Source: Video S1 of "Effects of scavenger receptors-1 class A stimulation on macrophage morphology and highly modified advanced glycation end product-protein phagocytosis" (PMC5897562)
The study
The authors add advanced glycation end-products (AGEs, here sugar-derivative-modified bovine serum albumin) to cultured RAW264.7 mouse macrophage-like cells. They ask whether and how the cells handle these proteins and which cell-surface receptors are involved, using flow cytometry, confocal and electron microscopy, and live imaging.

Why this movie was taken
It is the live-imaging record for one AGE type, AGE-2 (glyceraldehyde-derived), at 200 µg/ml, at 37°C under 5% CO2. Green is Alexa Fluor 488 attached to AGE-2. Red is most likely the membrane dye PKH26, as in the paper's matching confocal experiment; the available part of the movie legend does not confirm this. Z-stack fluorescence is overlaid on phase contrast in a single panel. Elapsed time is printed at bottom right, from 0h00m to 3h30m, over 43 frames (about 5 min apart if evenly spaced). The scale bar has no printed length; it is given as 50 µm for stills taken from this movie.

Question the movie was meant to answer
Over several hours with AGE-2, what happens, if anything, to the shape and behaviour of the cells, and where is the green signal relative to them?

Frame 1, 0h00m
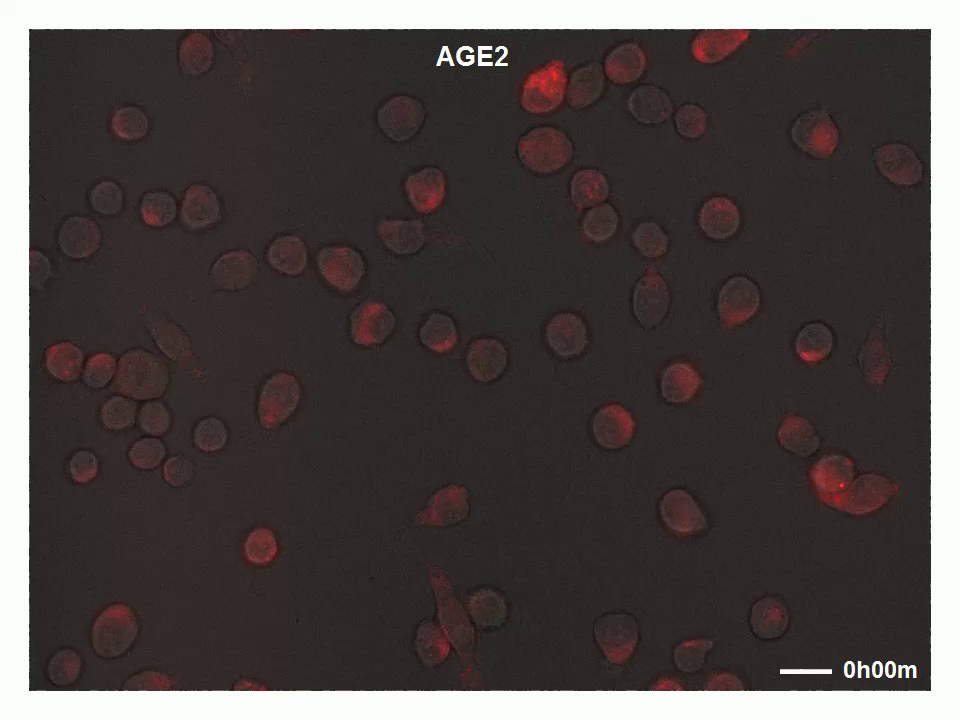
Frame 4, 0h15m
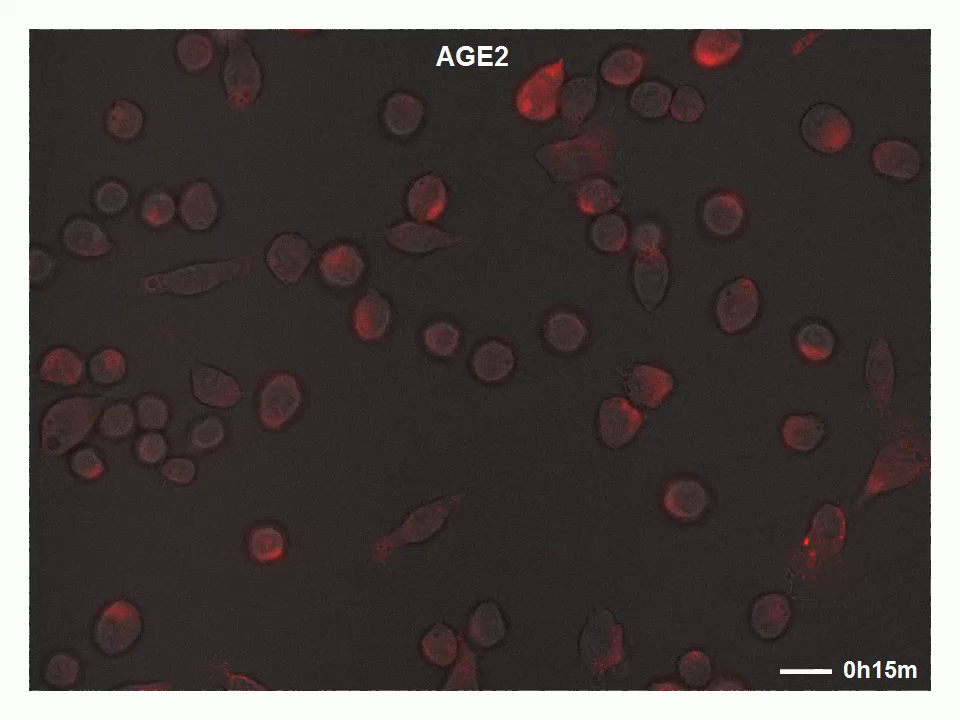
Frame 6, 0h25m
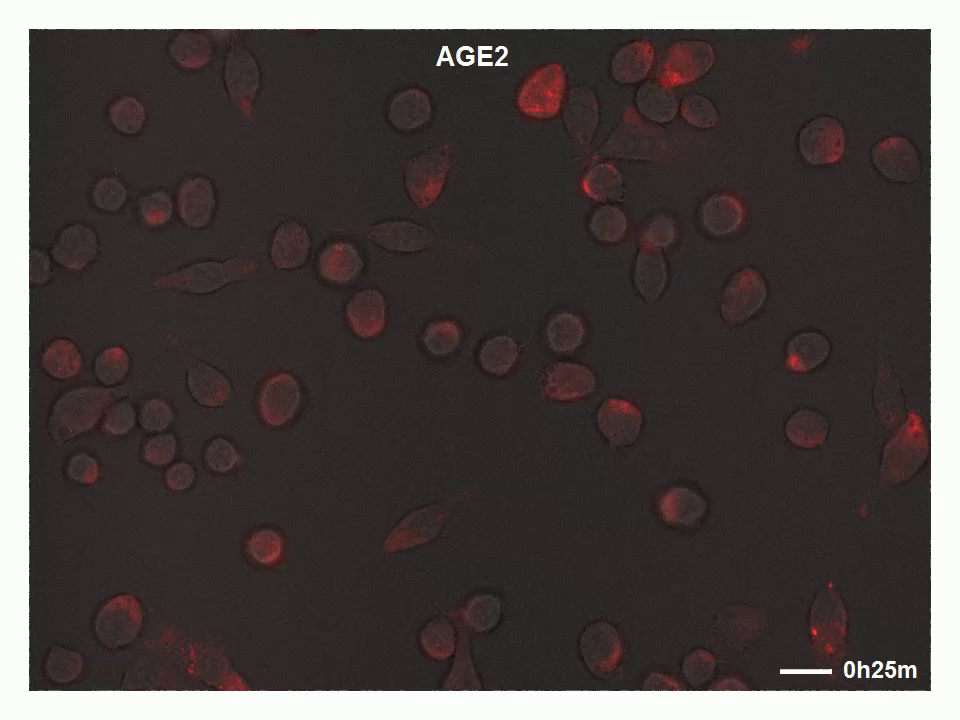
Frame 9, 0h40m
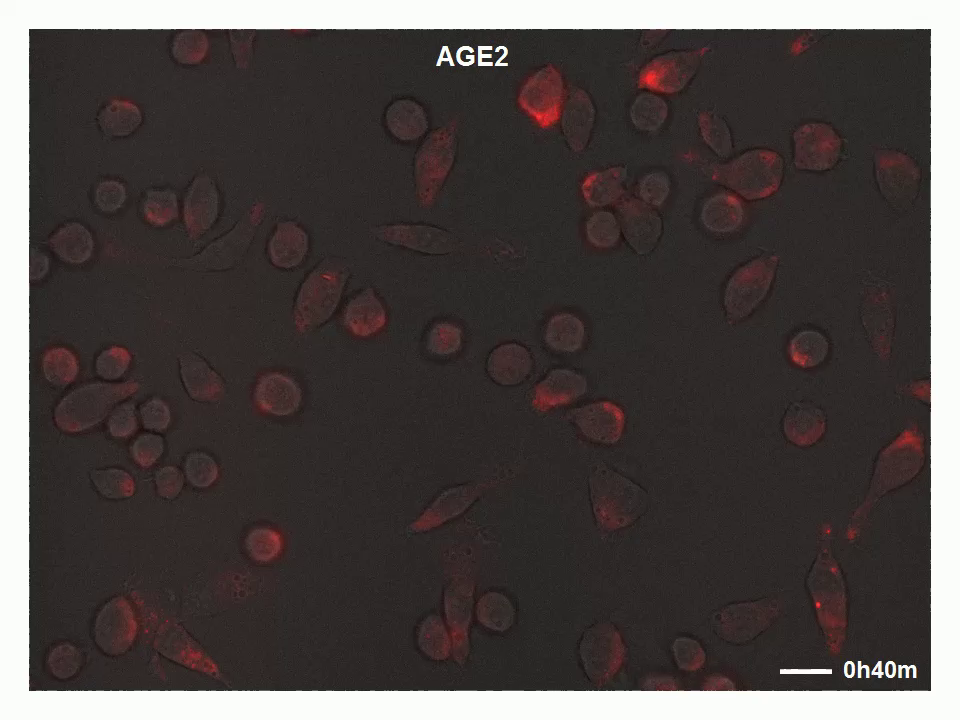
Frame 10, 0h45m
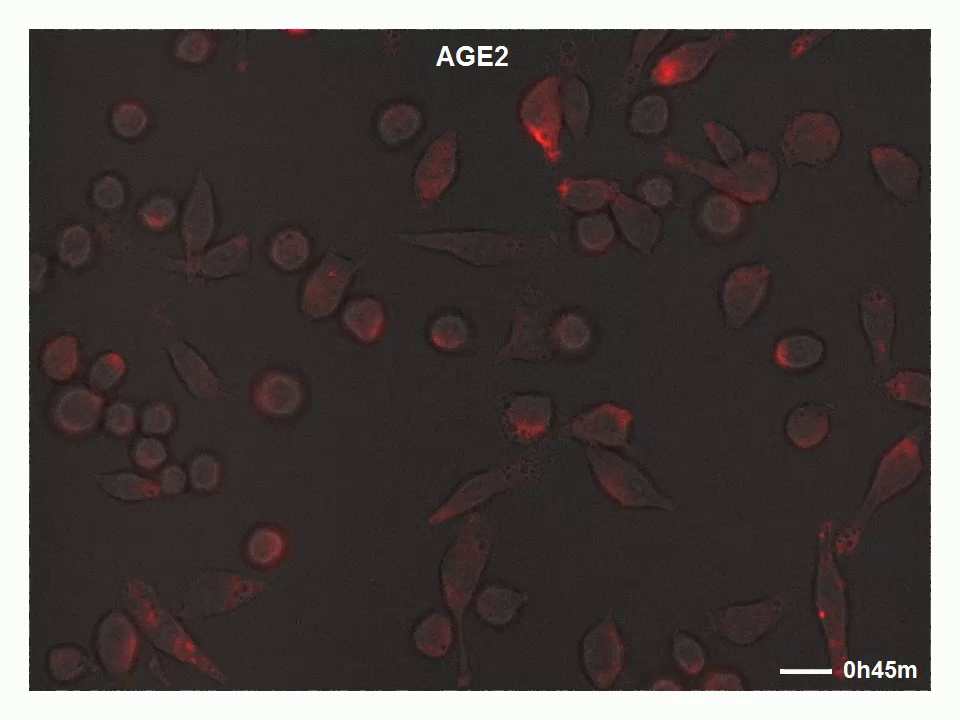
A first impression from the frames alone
The dye-rich pole of a stationary macrophage moves around the cell edge in one direction, and AGE-2 first appears at that pole. Seen: the membrane-dye crescent lies at the bottom of the cell at 0h00m-0h15m, lower left to left by about 0h25m-0h55m, upper left by 1h00m-1h10m and top by 1h15m-1h25m, while the cell barely travels. AGE-2 first overlaps this crescent at 1h10m-1h15m. The patch becomes indistinct around 1h40m-2h20m, and a mixed AGE-2 and dye patch reappears on the right at 2h30m-2h35m. The sequence is bottom, left, top, right, although the last step crosses a gap. Inference: the whole cell may roll on a weak adhesion, a uropod-like membrane cap may migrate around the cortex, or an endosome and centrosome cluster may orbit the nucleus. Random re-polarisation could produce the same sequence in one cell. The earlier notes treat the crescent only as a fixed asymmetry.

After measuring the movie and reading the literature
A macrophage's dye-bright pole wanders, not one way
In one nearly stationary macrophage the dye-bright pole swung about 200 degrees around the cell over 95 minutes, but it then faded into an even haze and re-formed at the bottom turning the opposite way, and most other round cells show smaller, directionless shifts of the same kind.

What cannot be tested comes first. Nothing but dye and AGE is marked, there is no AGE-free movie, and frames are 5 minutes apart. Neither the nature of the pole nor a role for AGE can be settled here.

The first reader saw the dye-rich pole of one round macrophage move one way around the edge, with AGE-2 first appearing there. About half holds. The cell barely travels and the stage does not drift. From 0h00m to 1h35m its crescent swings clockwise from bottom through left and top to upper right, 207 degrees net, 15 of 19 steps clockwise; the window was chosen after seeing it. At 1h10m-1h15m the brightest green spot in the field lies on the crescent, but it fades at once, and lasting AGE-2 signal comes from about 2h20m, after seven other tracked cells.

The rest fails. From 1h40m to 2h15m polarity nearly vanishes. I first read this as the pole facing the viewer; that is withdrawn, because the profile matches unpolarised cells and total red is not constant. Dispersal is equally possible. The patch re-forms at the bottom and moves right and up, counter-clockwise.

Other cells show milder versions. The pole shifts by at least 60 degrees in 16 of 32 round cells here and 26 of 45 in the AGE-3 movie; about half hold steadier. Only 2 of 32 and 3 of 45 reach 180 degrees. Angles spread about as a random walk, 4 of 71 segments pass p<0.05, and successive displacements are uncorrelated within wide errors, where simulated steady rotation gives 0.59-0.93. Whether the target exceeds chance depends on the calibration. A second cell may make more than a full turn through weak frames, so a rotating minority is not excluded.

A perinuclear endosome cluster is the likeliest pole. In the sharper AGE-3 movie such poles break into puncta that regroup; AGE and dye poles agree to about 5 degrees in gated frames; the paper's electron micrographs show AGE phagosomes on one side of the nucleus, and its stills show AGE crescents. Cells do not step away from the pole, which speaks weakly against a uropod-like rear. Whole-cell tumbling is neither shown nor excluded.

The passages read do not describe this motion, and hourly stills could not show it. Endolysosome clustering at the centrosome in RAW cells, and a centrosome that keeps moving around the nucleus in leukocytes, are published. What is left is a modest measurement. Nuclear and centrosome markers, a surface bead, an AGE-free control and faster imaging would test it.

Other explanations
1) Persistent rotation or orbit in a minority (about 0.15). For: target frames 1-20; cell (606,243); at least 180 deg in 2/32 and 3/45 cells. Against: opposite sense after the gap, near-zero population correlation. Random-walk calibration is indecisive: p=0.43 for any of 11 cells with S1 values, 0.05 with S2 values.
2) Whole-cell rolling or tumbling (about 0.15). For: target barely travels while the pole turns. Against/undecided: the gap, which I first read as the pole passing along z, has the profile of an unpolarised cell and red total varies by about a third. Not separable from internal movement.
3) Uropod-like cortical cap (about 0.07). For: crescent at the edge, corners opposite it in frames 8-14. Against: a rear cap predicts steps away from the pole; mean cosine is 0.03-0.08, with one of six tests (S2, 5 min) significantly but slightly TOWARDS it, CI 0.008-0.115. Weak test, because most cells hardly move.
4) Artefact: drift, misregistration, common flow (about 0.03). Against: zero drift; pole directions no more aligned than random (0.17 vs 0.21; 0.16 vs 0.17 expected), common-mode steps about at sampling error. A local focus change could contribute to the gap.

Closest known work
Nearest: PMC4197085 (opened): in leukocytes migrating to wounds in live medaka, the centrosome continuously shifts around the nucleus, with rotation of both. Same: an organelle pole whose angle keeps changing in a myeloid cell. Differs: migrating cells, in vivo, centrosome marked directly, no cargo.
PMC10354229 (opened): endolysosomes of RAW and other macrophages cluster at the centrosome. Differs: passages read give static distribution, not angular motion over hours.
PMC4930482 (opened): endosomes form a relatively immobile perinuclear cloud near the centrosome. Differs: no reorientation of the cloud in passages read.
PMC5752849 (opened): AGE-2/AGE-3 granules in J774.1 macrophages; immunostaining at set times.
PMC12135376 (opened): RAW centrosome biology; no rotation in passages read.
PMC2808253 (search abstract only): microtubules stabilise T-cell uropods.
Left as new: only the angle-versus-time measurement of a dye and AGE pole in round, nearly stationary RAW cells.

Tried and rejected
Ring-template tracking gave 42 (S1) and 60 (S2) tracks of at least 15 frames. Largest S2 rotation (-505 deg, k44) rejected by eye: scattered puncta and neighbour contact. S2 k28 mixes moving cells; (566,335) divides at about frames 27-29. Pole facing the viewer during the gap: claimed in my first version, withdrawn after comparison with unpolarised cells and simulated caps; the tilt reconstruction in a check is therefore not used. Pole as motility rear: not supported. Handedness: 17 CCW/14 CW in S1, 26/14 in S2, suggestive at most, and segments are not independent. Green onset order depends on the measure. One script block failed and was rerun. The range counts include neighbour contamination and split daughter cells that were not curated by eye.

